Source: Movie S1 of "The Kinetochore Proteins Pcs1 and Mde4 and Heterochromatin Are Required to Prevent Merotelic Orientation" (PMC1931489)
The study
The authors study how kinetochores of the fission yeast Schizosaccharomyces pombe, which each bind several microtubules, attach to the spindle. They compare wild-type cells with mutants lacking the kinetochore proteins Pcs1 or Mde4, or lacking Clr4, which is needed for the heterochromatin flanking the centromere.

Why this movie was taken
To follow kinetochores over time in living cells, alongside images of fixed cells. The cells are clr4Δ and express Nuf2-GFP, a tagged kinetochore protein, so bright spots report kinetochore position and shape. DNA, microtubules and cell outlines are not labelled. There is one panel, shown in grey, with no printed clock, label or scale bar. The file has 33 frames; the frame interval is not given in the text available. Related movies show pcs1Δ and wild-type cells. The file was matched to Movie S1 by file order and caption; several other movies show the same genotype and marker.

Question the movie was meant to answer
How do the position, shape and number of the Nuf2-GFP signals change over time in a dividing cell without Clr4?

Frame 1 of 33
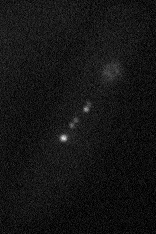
A fission yeast cell in mitosis must share three chromosomes, so six sister kinetochores, between two spindle poles. Nuf2 belongs to the Ndc80 complex, which grips microtubule ends, so each Nuf2-GFP spot marks a kinetochore, part of one, or an unresolved cluster. Each kinetochore binds about two to four microtubules, and all of them must come from the same pole. If one kinetochore holds microtubules from both poles (merotelic attachment), it is pulled both ways and can lag or stretch in anaphase. Clr4 methylates histone H3 on lysine 9. In other work, the resulting heterochromatin recruits Swi6, which is needed for stable cohesin binding at centromeres [PMC6329695]; this probably helps sister kinetochores face opposite poles. The movie tests how kinetochores behave without it.

This cell is probably already in anaphase. A diffuse glow lies in line with the row of sharp kinetochore spots and holds nearly half of all the Nuf2-GFP light, so it is probably the out-of-focus kinetochore group at one pole. If all six kinetochores carry similar amounts of Nuf2, it amounts to about three. The brightest sharp spot, at the other end, would mark the second pole and has light for only one or two. Between the two lie a pair of dim spots and, farther along, a brighter spot with a faint companion. Each pair has roughly the light of one kinetochore, which fits two lagging kinetochores each drawn out into two lobes, but one frame without labelled poles cannot prove it.

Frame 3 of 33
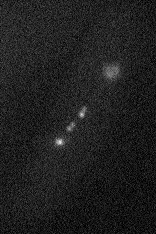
The spindle is already lengthening, and its lagging kinetochores are moving with the near pole. The brightest Nuf2-GFP cluster moved away from the out-of-focus far cluster, which held its place while becoming somewhat more compact, so their separation grew by about seven per cent. Drift of the stage or of the whole cell is unlikely, because it would have carried the far cluster along.

The two presumed laggards did not move quite alike. The outer one, the spot with a companion, stayed almost the same distance from the near cluster, so it fell farther behind the far pole. The middle pair moved less, leaving it slightly farther from the near cluster and closer to the outer laggard. Uneven pulling on kinetochores held from both poles could do this, although attachments are unseen. The faint companion now looks like a tail along the spindle axis; since the spot and tail together still carry about one kinetochore's share of the light, a single stretched kinetochore is likelier than two unresolved ones.

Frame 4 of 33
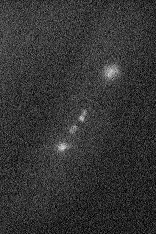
The spindle appears to have pivoted slightly: the near Nuf2 cluster swung sideways as it moved away from the far cluster, yet the row of kinetochores still points straight at that cluster. The shared alignment supports reading the whole line as one anaphase spindle, with a kinetochore group near each pole and the far one still unfocused but now stronger relative to the row. The distance between the groups grew by about three per cent, so elongation continues.

The laggards are not moving as one block. The tailed spot kept its distance from the near cluster and lies about two fifths of the way along the spindle, whereas the middle pair moved away from the near cluster and closed on the tailed spot. Uneven pulling on merotelic kinetochores could explain this, though attachments are unseen. The tail now looks more like a separate lobe, which fits a kinetochore drawn out along the axis or two neighbouring ones, but the weaker signal makes shape less certain.

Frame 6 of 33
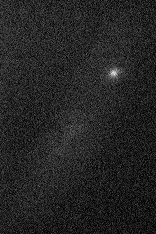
The cell probably still has all its kinetochores, although most are now hard to see. The focal plane appears to have moved: the row has faded to a broad haze just as the far Nuf2 cluster sharpened, so this is not evidence that Nuf2 left the kinetochores. The far cluster is compact, as expected if several kinetochores have gathered at one pole. Because the two ends come into focus at different levels, the spindle is probably tilted, and its apparent length underestimates the true one.

Before the focus changed, the near cluster drew about four per cent farther from the far one, consistent with continued anaphase elongation. The middle pair kept moving away from the near cluster and toward the tailed spot, and its signal became drawn out along the axis. Opposing pulls on merotelic kinetochores could produce this, but so could two kinetochores changing position. The laggards cannot be followed in the current plane, so whether they have reached a pole remains unknown.

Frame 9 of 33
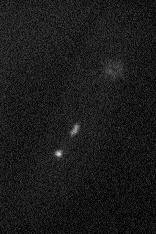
The lagging kinetochores are still strung between the two presumed poles and have now drawn together into one short bar. Their sharp return as the far cluster blurred again confirms that a focus shift hid them earlier. On refocusing, Nuf2-GFP showed a bright central spot with a weaker one on each side along the spindle axis. The outer spots then moved inward and the gaps closed. The bar carries a little under two kinetochores' share of all the Nuf2 light, as the laggards did before, so it probably holds two kinetochores. Two stretched ones whose facing lobes overlap would give the bright centre and weaker flanks.

The spindle is about seven per cent longer than when both groups were last visible together, nearly all of it gained before the laggards reappeared; since then neither cluster has moved much. The outer laggard shifted toward the near pole during this time, and the bar now lies less than a third of the way from the near cluster to the far one. Balanced but unequal pulls could hold the laggards there.

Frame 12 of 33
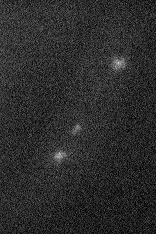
One lagging kinetochore appears to have broken from the group and travelled to the near pole while the rest stayed behind. The short bar first extended along the spindle axis into a chain. One Nuf2-GFP spot then separated and came to lie beside the near cluster, leaving a two-lobed signal. That spot is no longer distinct, and the near cluster is broader and its share of all the Nuf2 light has risen from about a quarter to more than a third, so it probably joined the cluster rather than merely leaving focus. The bar therefore was not a single stretched kinetochore. The departing spot and the two lobes left behind each carry roughly one kinetochore's share, so two laggards are the likeliest count, the remaining one still drawn out.

If the departing kinetochore was merotelic, its microtubules to the far pole may have detached or been outpulled. The remaining signal still sits less than a third of the way along the spindle, as expected if opposing pulls persist there. The two clusters are now about a tenth farther apart, mostly gained early in the interval, which makes anaphase elongation more convincing, although tilt could contribute.

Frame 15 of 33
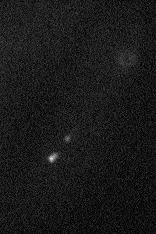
The remaining lagging Nuf2-GFP signal is now moving toward the near pole, so the opposing pulls I thought were holding it in place are not balanced. It first sharpened into two lobes along the spindle axis. Its pole-facing lobe then dominated, with a faint tail pointing toward the far pole, and now it is a compact spot with at most a trace of tail. Its gap to the near cluster shrank by about a quarter, mostly in the later part of the interval. A merotelic kinetochore losing its far-pole attachments could stretch and recoil this way. Its share of the light stayed near one kinetochore's throughout, or slightly below, so a second kinetochore merging with it or leaving it is less likely.

The near cluster is drawn out along the axis with a weaker inner shoulder, which could be the earlier arrival sitting just short of the pole. The clusters are roughly a tenth farther apart again, with both moving outward, supporting continued anaphase elongation; the far cluster's defocus makes the distance approximate.

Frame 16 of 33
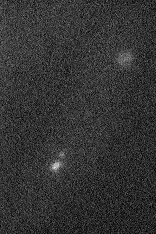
The last distinct lagging kinetochore is moving quickly toward the near pole, nearly halving its gap to that pole's Nuf2-GFP cluster in one frame, after closing about a quarter of it over the previous three. The near cluster itself moved outward, so the laggard had to outpace its receding pole. That acceleration fits a merotelic kinetochore whose far-pole microtubules have let go or been outcompeted, leaving the near-pole fibre to shorten against little resistance. It is still a small separate spot, so it has not yet joined the cluster, and the cluster remains slightly elongated, as if the earlier arrival still sits on its inner side.

The two clusters are a few per cent farther apart and their axis has pivoted slightly, consistent with continued spindle elongation. The far cluster looks stronger relative to the near one, probably because focus shifted toward it; this and the noisier signal mean that the loss of the laggard's tail cannot be taken as recoil.

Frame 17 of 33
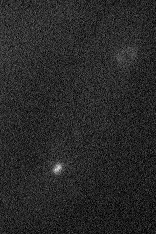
The last lagging kinetochore has probably reached the near pole, because its separate Nuf2-GFP spot is gone and the near cluster remains compact, slightly drawn out along the spindle axis. Closing the remaining gap within one frame would continue the speed-up seen just before, as expected if little far-pole pull remained. Loss of focus is a weaker explanation: the near cluster is still sharp, and its share of the Nuf2 light has risen, as expected if it gained a kinetochore. The merger itself was not caught.

The clusters are roughly four per cent farther apart, suggesting continued elongation, although the far cluster is now too defocused to place precisely; its broad, uneven outline is not evidence that its kinetochores have separated.

The near group now carries about as much Nuf2-GFP as the far one, whereas at the start it had roughly half as much. An even share, probably three kinetochores at each pole, is therefore likely in number. Equal numbers do not prove that every pair of sisters was split, and single kinetochores cannot be identified within the clusters, so the daughters' chromosome content remains open.

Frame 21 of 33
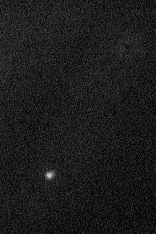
The spindle keeps elongating in anaphase B, carrying the two kinetochore groups apart now that no separate laggard is visible. By the frame before this one, the clusters were about a tenth farther apart, gaining a few per cent each frame. The near Nuf2-GFP cluster also moved outward throughout, so the gain does not rest only on the poorly focused far cluster. In other fission yeast work, motors such as Cut7 and Klp9 slide overlapping microtubules from opposite poles to drive this separation; the microtubules are unseen here.

No spot reappeared between the clusters, which strengthens the view that the last laggard joined the near pole. That cluster stayed slightly drawn out and is now rounder, as expected if its kinetochores gathered more tightly, though a tilt or focus change could do the same. The far cluster spread into a faint ring typical of defocus and is now almost invisible, so its kinetochores have probably left the focal plane rather than lost Nuf2.

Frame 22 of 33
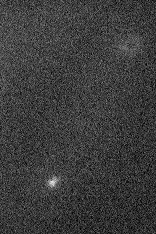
The spindle is probably still elongating while also pivoting. The near Nuf2-GFP cluster moved outward and at least as far sideways, while the far cluster shows no clear movement. The outward part would add about three per cent to their separation, in line with earlier frames, but the far cluster is too blurred to confirm such a small gain. The sideways part cannot come from sliding along the spindle; the long spindle probably swung or bent within the cell.

The far cluster's faint return in the same place fits kinetochores that still carry Nuf2 but lie out of focus, although part of its visibility comes from the brighter display.

The near cluster is again drawn out toward the far pole, so its rounder shape earlier is weak evidence for lasting tight gathering. A kinetochore may sit just inside the others, but the signal is noisier and a focus change could contribute. No separate laggard has reappeared.

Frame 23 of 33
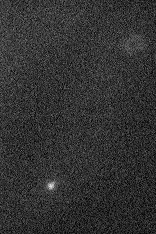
The spindle is still elongating in anaphase B, and this step shows it more directly than the last. The near Nuf2-GFP cluster moved outward almost exactly along the line joining the clusters, adding nearly three per cent to their separation. The far cluster also appears to have moved away, bringing the total gain to perhaps five or six per cent, although its ring-like blur makes its position uncertain. Whole-cell or stage drift would move both clusters the same way, so their opposite movements point to the poles being pushed apart, probably by microtubule sliding in the unseen midzone. The sideways swing of the near cluster did not continue, so the earlier pivot was probably brief.

The near cluster is rounder again, with only a slight extension toward the far pole. Its kinetochores therefore remain gathered, and the change back and forth gives little support for one persistently trailing the others. No laggard has reappeared in this focal plane.

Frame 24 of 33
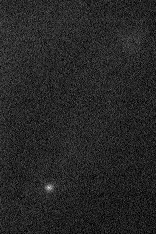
The spindle is probably still elongating, but this step adds less than the last. The near Nuf2-GFP cluster moved outward by slightly under two per cent of the clusters' separation, mostly along the spindle axis. The far cluster has faded almost into the background, so any outward movement there is uncertain, and one smaller step does not show that anaphase B is slowing. Both clusters may also have shifted slightly to the same side, which fits a small drift of the whole cell better than another spindle pivot.

The near cluster is now nearly round, with a small core inside a weak halo, and its extension toward the far pole is gone. That fits kinetochores held close together near the pole, although slight defocus would also round the signal. No laggard is visible between the clusters. The far kinetochores have probably moved farther out of focus; bleaching may add to the dimming, so this is not evidence that they lost Nuf2.

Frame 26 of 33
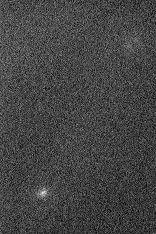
The spindle is still elongating in anaphase B, in uneven steps. The near Nuf2-GFP cluster moved outward by only about one per cent of the clusters' separation at first, then by roughly three per cent in the next frame. The small step noted last time was therefore not the end of elongation, and steady microtubule sliding seen through small shifts of the cell or spindle could give this pattern. The near cluster also moved slightly sideways, while the far one shows no clear net movement, so a small spindle pivot fits better than drift of the whole cell.

The near kinetochores remain together. Their signal is broader, with a core again drawn out roughly toward the far pole, but higher noise and a possible focus change make this weak evidence for a trailing kinetochore. No separate laggard has reappeared. The far kinetochores still show as a faint, uneven blur, consistent with staying out of focus; its apparent lobes are too close to noise to count as separated kinetochores.

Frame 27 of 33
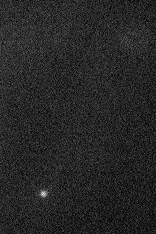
The near kinetochores remain held together at their pole, and the spindle shows no measurable elongation in this step. The near Nuf2-GFP cluster shifted by well under one per cent of the clusters' separation, too little to separate from noise. Since earlier steps were also uneven, one still frame does not show that anaphase B has ended; a real stop would have to persist.

The cluster is now a compact, nearly round spot that stands out more strongly from the background, and both its broad halo and its drawn-out core have gone. A small return to focus explains this better than rapid recruitment of Nuf2 or a sudden tightening of the group. It further weakens the idea that one kinetochore was trailing the others.

No laggard has reappeared between the clusters. The far kinetochores are barely detectable, partly because the display is darker, so their position, and thus any outward movement on that side, cannot be judged.

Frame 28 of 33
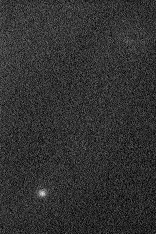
The spindle shows no measurable elongation for a second step in a row. The near kinetochores moved by just under one per cent of the clusters' separation, almost entirely sideways to the spindle axis, and gained almost nothing outward. A slight spindle swing or a small drift of the cell could cause this, and the far Nuf2-GFP cluster is too faint to tell them apart. Two still steps after several of one to three per cent make a slowing of anaphase B more plausible, perhaps as the spindle nears full length or the pole meets the cell end. However, neither the cell outline nor the spindle is visible, and elongation on the far side could go unnoticed.

The near kinetochores remain one round group. Its slightly softer edge is within the focus changes seen before, so it does not suggest that they are spreading apart. No separate laggard is visible above the noise between the clusters, so late-arriving kinetochores probably remain with the near group.

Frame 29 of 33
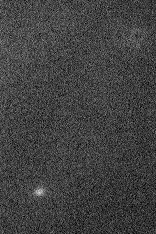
The spindle probably swung slightly rather than lengthened from the near side, whose kinetochores gained almost nothing outward for a third step. The near Nuf2-GFP cluster moved by nearly two per cent of the clusters' separation, almost entirely across the spindle axis and in the same sideways direction as in the previous step. The far cluster returns as a faint, broad blur that seems displaced to the opposite side, which favours a pivot over drift of the whole cell. It may also lie slightly farther out, so elongation could continue from that end, but its earlier position was too faint to measure this. Slowing of anaphase B therefore remains plausible but unproven.

The near kinetochores stay in one group. Their signal is softer and somewhat broader, more across the axis than along it, so it does not suggest a kinetochore trailing toward the far pole; defocus and noise are sufficient explanations. No separate laggard is visible.

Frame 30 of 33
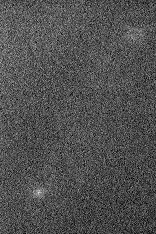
The spindle may still be lengthening, with most of the gain now on the far side. The far Nuf2-GFP cluster appears to lie outward by about two per cent of the clusters' separation, almost along the spindle axis, while the near cluster moved outward by well under one per cent. Pole-to-pole sliding could continue this way if the near pole were blocked, for example by the cell end, but that end is unseen. The far signal is broad and its centre uncertain, so this weakens the case for anaphase B slowing without ruling it out.

The near kinetochores remain one group: their signal has a weaker core within a wider halo, just as the far cluster became easier to see. A small focus shift toward the far side explains both changes better than Nuf2 leaving one group and joining the other. No separate laggard stands out between them, though the higher noise could now hide a dim one.

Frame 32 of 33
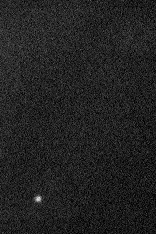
The near kinetochores have resumed moving outward, so the suggestion that their pole was blocked or that anaphase B was ending now looks weaker. In the first step both Nuf2-GFP clusters shifted slightly to the same side, which fits a small drift of the whole cell, with little change in their separation. In the second, the near cluster moved outward by about three per cent of that separation, mostly along the spindle axis, much like its earlier steps. Continued microtubule sliding is the likely cause, but the far cluster is now too faint to exclude drift along the axis.

The near kinetochores remain one tight group: their signal became broader and noisier, then returned as a sharp, round spot as the far one faded. Focus moving back to the near pole explains this opposite change better than kinetochores scattering and regrouping. No laggard stands out between the clusters even with the near pole sharp, supporting the view that the late arrivals stayed there, although a dim or out-of-focus one could be missed.

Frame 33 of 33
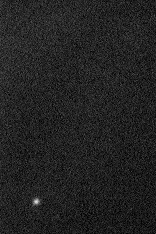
The near kinetochores kept moving outward, so the spindle is probably still in anaphase B when the movie ends. Their Nuf2-GFP cluster advanced by nearly two per cent of the last measurable separation, mostly along the spindle axis. This second consecutive outward step further weakens my suggestion that elongation was ending, although the far cluster is essentially lost in the background and drift along the axis cannot be excluded.

The near group remains one compact, round spot, with no laggard visible between the poles. Across the movie, then, this clr4Δ cell had what were probably two kinetochores lagging in anaphase, often drawn out into two lobes, which shifted unevenly and then seemed to join the near pole one after another. Merotelic attachment, perhaps favoured by the loss of centromeric heterochromatin, could explain the delay and the shapes, but the microtubules were never seen. While both groups could be measured, the near one rose to about the same light as the far one, so three kinetochores per daughter is likely. Whether each daughter received one copy of every chromosome remains unknown.

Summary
In fission yeast anaphase, kinetochores grip microtubule ends and gather at the poles while sliding microtubules push the poles apart. A kinetochore bound to both poles can lag. The frame interval is not given, so times are frame numbers. In this clr4Δ cell, Nuf2-GFP spots lay between two presumed pole clusters from frame 1. They shifted unevenly and drew into a short bar by frame 9. By frame 12, one spot had separated and apparently joined the near pole. The remaining signal became compact by frame 15, moved quickly poleward in frame 16, and was no longer separate by frame 17. The near group's share of the Nuf2 light rose from about a quarter to about half as the laggards arrived, while the far group stayed near half.

The cluster separation grew by about a third between frames 1 and 12, had nearly doubled by frame 22 and reached about 2.3 times its starting value by frame 31, so the spindle elongated both before and after the laggards disappeared. The near kinetochores then stayed together and kept moving outward, with a pause around frames 27–31 during which the far group seemed to supply most of the gain. The far group drifted out of focus and was essentially lost by frame 33. Microtubules, poles and cell outline were never visible.

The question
The movie answers this partly. For position, lagging Nuf2-GFP signals sat along the spindle and then moved to the near pole one after another (frames 1–17), while the clusters separated (frames 1–31). For shape, the inner signals changed from paired spots to a bar, a chain, a two-lobed signal and finally one compact spot (frames 1, 9, 10–15). Stretching fits merotelic attachment, but neighbouring kinetochores too close to resolve look similar. For number, frame 1 shows up to four inner spots and frame 17 none. The four spots together carry a little under two kinetochores' light if all six are equal, so two stretched laggards are likelier than four. In the paper's wild-type movie, kinetochores part into two compact, equally bright groups without a persistent laggard. One cell of each kind still does not allow a conclusion about Clr4.

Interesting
1. Four inner spots plus two pole clusters seem to nearly exhaust the six sister kinetochores, but the far cluster alone holds about half of the Nuf2 light. Each inner pair holds about one kinetochore's share, and the last two-lobed signal became a single spot with little loss of light. I favour two kinetochores each split by opposing pulls, with moderate confidence; the estimate assumes equal Nuf2 per kinetochore and that blurred light is fully counted. Tagging one centromere with lacO/LacI in a second colour, alongside Nuf2, would test this.

2. Both laggards seemed to reach the same pole, the last one accelerating, and the two poles ended with about equal Nuf2 light. Loss of far-pole microtubules could cause the movement, and an equal split suggests three kinetochores per daughter. It would not reveal two compensating errors, such as one sister pair going to each pole together. I am moderately sure of the direction and count but unsure of the cause. Fast z-stacks with labelled poles, microtubules and individual centromeres would show both.

3. The spindle lengthened while kinetochores still lagged, so anaphase B did not wait for them. It may have been slowed: the separation grew by about three per cent of its starting value per frame while both lagged (frames 1–12) and by about six per cent per frame afterwards (frames 12–23). I am confident of the lengthening but not of the link, because tilt and defocus affect lengths and the speed-up could be normal anaphase timing. Measuring three-dimensional pole separation in clr4Δ and wild-type cells, with and without laggards, would tell.

